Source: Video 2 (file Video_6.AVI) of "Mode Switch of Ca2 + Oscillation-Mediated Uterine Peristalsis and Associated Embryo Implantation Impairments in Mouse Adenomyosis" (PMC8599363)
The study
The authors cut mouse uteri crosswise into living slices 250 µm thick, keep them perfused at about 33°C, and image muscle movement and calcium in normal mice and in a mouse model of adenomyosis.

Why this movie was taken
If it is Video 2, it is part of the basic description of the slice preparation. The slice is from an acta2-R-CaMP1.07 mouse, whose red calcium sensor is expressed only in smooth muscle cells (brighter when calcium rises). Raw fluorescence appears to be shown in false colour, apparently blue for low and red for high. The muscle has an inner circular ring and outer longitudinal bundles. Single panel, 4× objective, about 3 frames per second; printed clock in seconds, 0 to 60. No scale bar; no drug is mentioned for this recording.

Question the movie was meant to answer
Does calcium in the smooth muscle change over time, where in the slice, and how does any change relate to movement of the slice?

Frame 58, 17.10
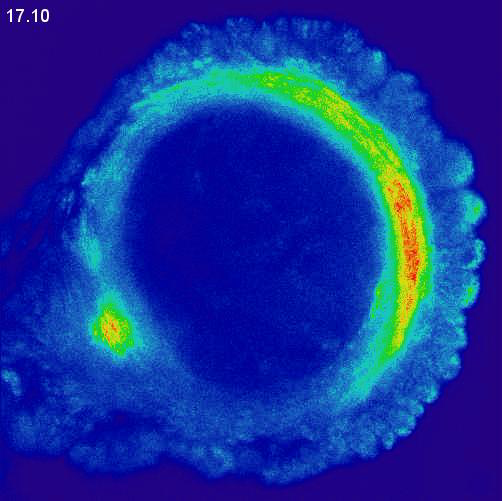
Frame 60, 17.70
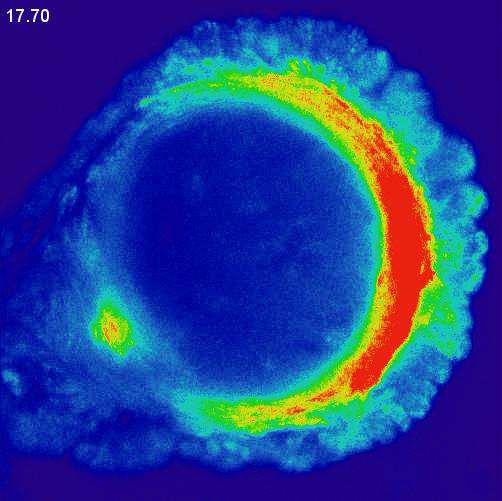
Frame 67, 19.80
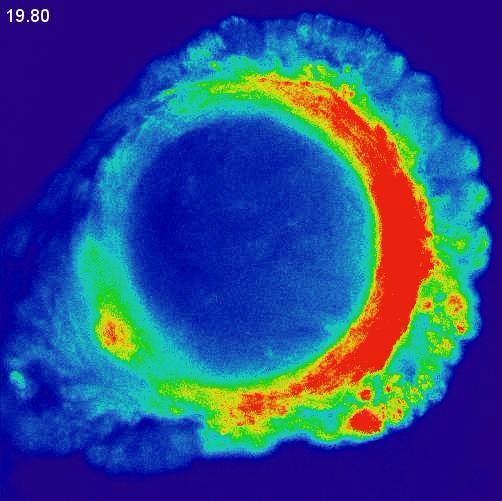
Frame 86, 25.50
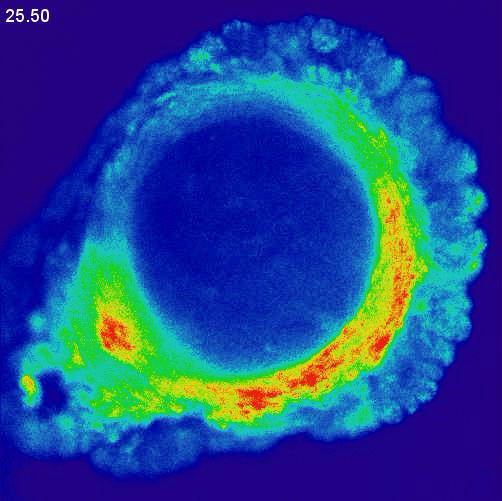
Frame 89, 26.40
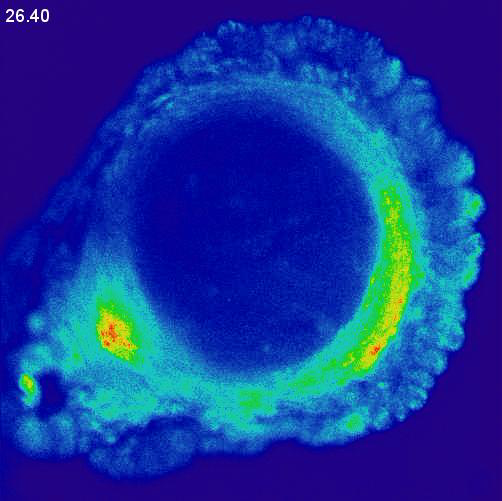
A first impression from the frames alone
Upper ring and lower wall fire out of phase, as if excitation circles the ring against the direction of the first wave. Seen: at 22.2 s the upper ring is bright; at 24.0 s it is dim while the lower wall is bright; at 25.5 s the lower wall and focus side are bright while the upper arc fades. The notes give a sequence of upper ring (22.8 s), focus-side wall, lower wall, then upper arc again (24.0 s), and a similar order at 41.4-42.3 s. The contrast between 30.6 and 32.4 s is alike. Inference: an anatomical re-entrant circuit around the endometrium could sustain a train without a new pacemaker event each round. The main rival is a pacemaker in the saturated arc with conduction out both ends at unequal delay. A cut slice makes a closed ring that may not act this way in the intact organ.

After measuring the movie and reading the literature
Calcium wave may circle a uterine slice once
In one living slice of mouse uterus, one of six beats in one burst ran more than once around the closed muscle ring, opposite to the wave that began the burst; other beats spread both ways and collided, and whether the returning wave re-excited the muscle was not tested.

The decisive tests, a radial cut and fast unsaturated imaging, cannot be run on this movie, and part of the evidence goes against re-entry as the engine of the bursts. What can be said is narrower: after one of six upstrokes of the top arc in the first burst, in one slice, excitation went once around the ring.

The first burst begins upper left and sweeps clockwise over the top, right wall and bottom in about a second. The top and bottom later fire out of step, as the first reader saw. I inverted the false colours, unrolled the ring and timed upstrokes only on pixels that never saturate. From 22.8 to about 25 s a front passes from the top to the left wall, the lower-left corner, the bottom, up the right wall, over the top and on to the left wall: 495 degrees in order, at 1.7 s per turn, counter-clockwise. Surrogates with shifted blocks reached 300 degrees at most, which rules out independent sectors but not a pacemaker. The lap survives lumen-glow subtraction, is absent in an outer band that misses much of the left wall, and one loose setting gives a 555-degree path in the third burst, where the frame rate is too slow to trust direction.

The neighbouring rounds differ. At 21.6 s, and again at 24.9-25.5 s, the left wall and bottom rise before the corner between them, as when two fronts meet. The right arc peaks every 0.6 s early in the burst, too fast for a whole-ring circuit. The second burst starts in the right arc, spreads both ways and collides at lower left, the pattern listed as refuting. The summed neighbour lag is only half a period. The one other calcium movie shows no full lap.

The order of activation is seen; its cause is untested. During the lap the right arc fires in order from the bottom side, as a returning front would do, but a right-arc source with an interval near the conduction time would look much the same. I give whole-ring re-entry 40% for that lap and 8% for sustaining the burst.

The source paper plots this recording as one fluorescence trace and one area trace; I found nothing on direction or origin within the ring. Re-entries and circulation were already reported with electrodes on non-pregnant human uteri. What would be new is a calcium lap around a mouse ring. A cut slice isolates that ring, so relevance to the intact organ is unknown.

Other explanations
1. Pacemaker or fast local source in the right arc, with a period close to ring conduction time (about 50% for f77-84; about 80% for the trains as a whole). For: two-armed start of train 2, arc peaks every 0.6 s, collisions at f73-74 and f84-86. Against: at f79-80 the arc is activated in order from the bottom side with no visible clockwise arm; but the bottom had just fired and may have been refractory, so this does not exclude it.
2. A small circuit or out-of-plane path within the thick arc: cannot be separated from 1 at 3.3 frames/s with saturation.
3. Aliasing: under 5% for f77-84 (about 63 deg per frame), likely a problem at f139-142.
4. Lumen glow or colour clipping: under 5%; the lap survives lumen subtraction and tighter caps (480-525 deg). Motion was not registered out, so it is less well excluded (about 5%), although the fronts are local patches in difference images.
5. Chance ordering of independent sectors: surrogate maximum 300 deg, but the window was picked by eye.

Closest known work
Nearest opened: PMC7376519 (passages). Electrode grids on freshly removed non-pregnant human uteri: visual analysis found plane waves and erratic patterns 'characterized by re-entries and circulation', citing Lammers 1997. Same: re-entry as a uterine conduction pattern, ex vivo, non-pregnant. Differs: serosal electrodes, human, not around a cross-section. Left as new: one calcium lap around the closed circular ring of a mouse slice.
Lammers 1997, 'Circulating excitations and re-entry in the pregnant uterus': not opened, no PMC id found; title seen in reference lists.
PMC13134432 (passages): review; variable start sites and multidirectional propagation, which fits rival 1.
PMC6046083 (passages): rat pacemaker zones at placental sites; no re-entry passage returned.
PMC10973447 (passages): non-pregnant rat electrode mapping; cites Lammers 1997; no ring circulation passage returned.
Nine keyword searches gave no paper on calcium re-entry around a uterine ring; the search covers titles and abstracts of open papers only.

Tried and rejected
Neighbour-lag sum: right sign (-2.9 frames, f69-87) but only about half a period; not proof. In f131-144 and f136-144 it is spoilt by one edge-limited lag of 3.0.
Winding number: consistent in f77-83, random at rest; supportive only.
Similar loop at 41.4-42.3 s: not resolvable; the 555 deg path in the loose inner-band setting shrinks to 315 deg or less at the higher threshold.
30.6 versus 32.4 s: train 2 starts two-armed; no lap shown.
Outer band: lap not found.
Video_1: no lap found.

